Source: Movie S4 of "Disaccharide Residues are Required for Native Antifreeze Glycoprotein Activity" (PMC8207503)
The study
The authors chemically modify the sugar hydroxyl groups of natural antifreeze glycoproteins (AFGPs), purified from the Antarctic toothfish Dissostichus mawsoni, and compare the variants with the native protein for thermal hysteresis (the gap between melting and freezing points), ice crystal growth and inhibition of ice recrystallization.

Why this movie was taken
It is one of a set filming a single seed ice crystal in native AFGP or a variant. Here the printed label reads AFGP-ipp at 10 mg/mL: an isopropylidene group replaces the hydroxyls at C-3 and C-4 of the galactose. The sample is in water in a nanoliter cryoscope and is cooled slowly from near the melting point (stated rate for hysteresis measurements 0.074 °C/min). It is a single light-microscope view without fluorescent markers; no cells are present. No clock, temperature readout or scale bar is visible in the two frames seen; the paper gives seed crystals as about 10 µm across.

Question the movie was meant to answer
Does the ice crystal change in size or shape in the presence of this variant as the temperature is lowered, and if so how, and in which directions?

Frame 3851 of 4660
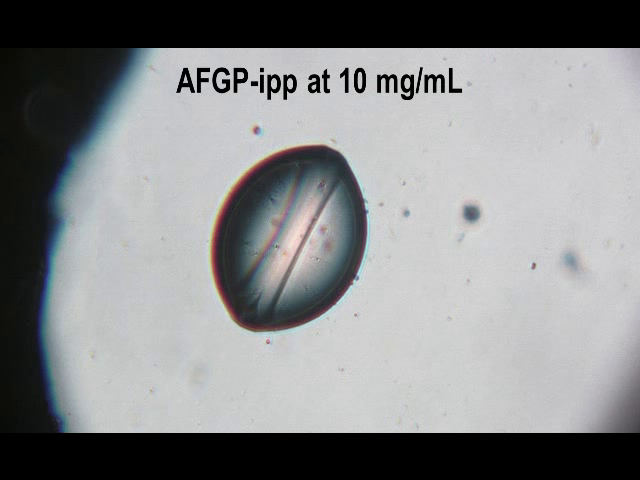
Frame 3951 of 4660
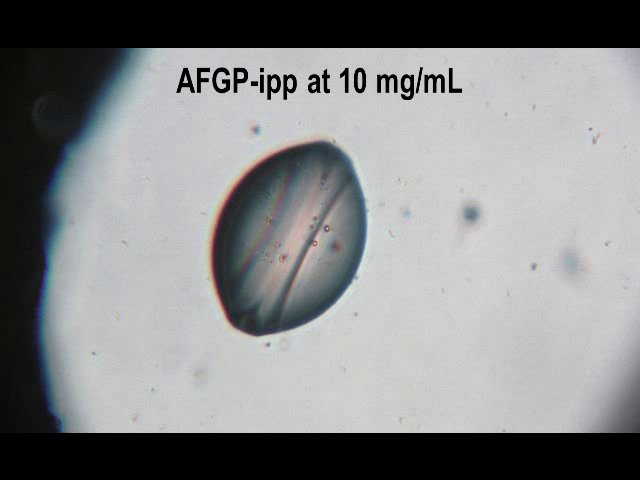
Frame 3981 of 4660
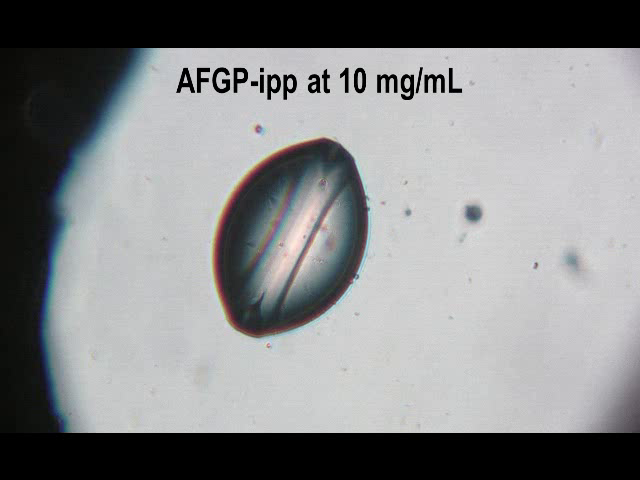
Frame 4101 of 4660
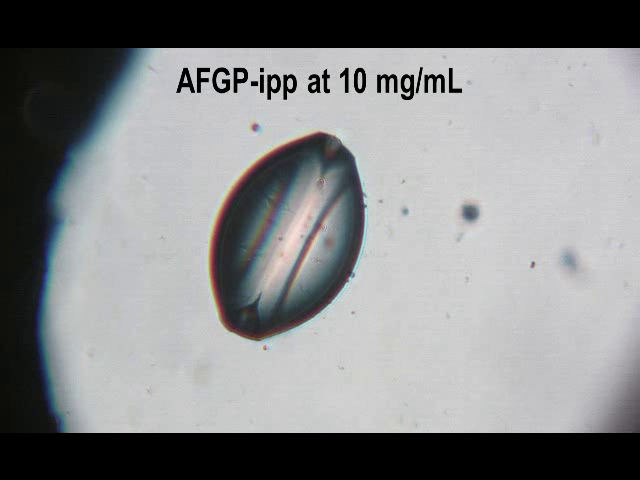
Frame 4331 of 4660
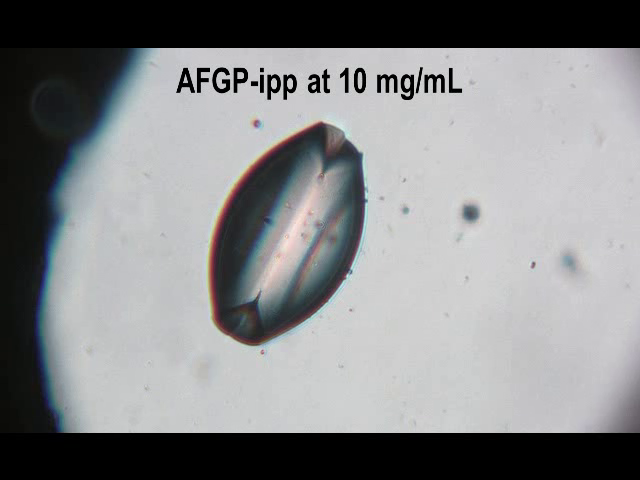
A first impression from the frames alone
The apices of both end hollows stay about where the spire tips first met the droplet edge. Seen: measured against the particle cluster over the crystal, the apex of each hollow at the end of the movie lies close to the place of the corresponding spire tip at about 3588, before the droplet was deformed. From about 4101 the apices hardly move while the corners around them advance. The hollows therefore seem to deepen because their rims grow outward, not because a notch cuts inward. Inference: ice at the axis stopped growing once it reached the droplet surface, perhaps because no liquid water remained in front of it, while ice around it kept growing and carried the surface along. This adds a cause to the earlier ideas of rejected glycoprotein or creased skin. The companion AFGP 8 movie also has hollows, so this is probably a general result of directional growth in a droplet.

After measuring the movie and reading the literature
Ice-crystal end hollows: apices nearly fixed, rims grow
In two films of ice growing in small oil-covered antifreeze droplets, the bottoms of the hollows at the crystal's ends stay nearly still while the ice around them grows outward; why they stay still was not tested.

First, what is missing. The cause was not tested: that needs crystals that never meet the oil, a side view of the droplet, and proof of what fills the hollows. The nearest comparison, AFGP-car, came out against a required boundary.

In AFGP-ipp, ice grows two long spires along its c-axis across a small oil-covered droplet, then thickens, and each end acquires a hollow. The first reader said that the bottom of each hollow stays where the spire tip met the droplet surface.

The late kinetics are seen in 2 of 2 movies where both apices could be measured. In AFGP-ipp the apex-to-apex distance went from 141 to 149 px by tracking between 4097 and 4649 (edge readings 141-151.5 px), while droplet length grew from 220.5 to 247 px. So the apices creep outward at up to about 30% of rim advance. In AFGP 8, with a nearly still background, apices stay within about 2-3 px from 1603 to 2551 while the ends advance 29 px together. Late deepening is therefore mainly rim growth.

The link to contact is weaker. A bright spot marks the lower tip at the dark rim before the droplet bulges in both movies, and the ipp lower apex ends within about 5 px of it. But the apices project inside the original outline by about a quarter of the final depth in ipp and half in AFGP 8. The upper ipp tip is hidden. The first phase was not tracked cleanly: the lower AFGP 8 reading steps from +85.5 to +64 between 1399 and 1501, probably a change of feature, and ipp readings at 3585-3849 follow the dark rim. Early inward movement is not excluded.

The likely cause is that the tip runs out of water at the surface while ice around it grows on. In AFGP 8 the hollows vanish within six frames on warming, as an oil meniscus might; the oil is inferred.

One of the four other movies repeats the finding (AFGP 8) and one speaks against its cause. In AFGP-car a rough zone opens behind a tip still about 45 px from the projected edge, and its inner end stays put, unless that spire touches the top or bottom. The other two are not informative.

The paper already states that tip growth stops at the interface and a-axis growth follows; Figure 4 shows only activity. The hollows are not described in the passages or legends read. What remains new is a small geometric detail in two crystals.

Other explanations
1. Hopper-type growth through glycoprotein build-up or poor supply at the axis, without a boundary: about 0.3 for ipp/AFGP 8. For: in AFGP-car a rough zone opens behind the upper tip by about 499-571 with the tip still about 45 px from the projected edge, and a line at about +33 stays put from about 380 to 1030 while the edge goes from +86 to +110. Against: spires in ipp and AFGP 8 look solid and sharp until the rim. Caveat: the car spire may be tilted and touch the droplet's top or bottom, or the zone may be facet roughness.
2. Notch cutting inward: about 0.05. Late apices do not move inward by more than about 2-3 px in AFGP 8 and creep outward in ipp. Not excluded early: the lower AFGP 8 reading steps from +85.5 to +64 between 1399 and 1501, judged a switch of feature.
3. Creased surface skin: about 0.05; needs no fixed ice apex, but could shape the meniscus. Untested.
4. Optics of the droplet edge as whole cause: about 0.05. Focus changes near 3420, 4000 and 4480 shift brightness, but outline notches are real; optics does limit position accuracy.

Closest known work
Nearest opened: PMC8207503 itself: same tip arrest at the water/oil interface and later a-axis growth. Left as new: the end hollows, and that their apices stay nearly fixed while rims advance, in 2 crystals. PMC3481565 (passages): same kind of oil-covered nanolitre droplet and c-axis spicules; no hollow ends in the passages found. PMC10937636 (passages): ice piercing a brine film at a droplet surface; different geometry. PMC5338005 (passages): AFGP rejection alters c-axis growth in bulk; no boundary. PMC7175324 (passages): AFGP plane binding. PMC7801427 (abstract only): crater under a droplet on ice. Hopper and hollow-column crystals are established knowledge, with no paper opened; a check found none that matched.

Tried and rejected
Registration on particles over the crystal (they move relative to each other; tracks drifted). Contact place of the upper ipp tip (hidden by dark rim). Gradient values before 3969 in ipp (mostly the lens rim) and before 1501 in AFGP 8 (lower end on the coloured spot) were not used as apex positions, but are reported. Spicule-bundle movies as tests. Searches on hollow ice and droplet interfaces found no match.

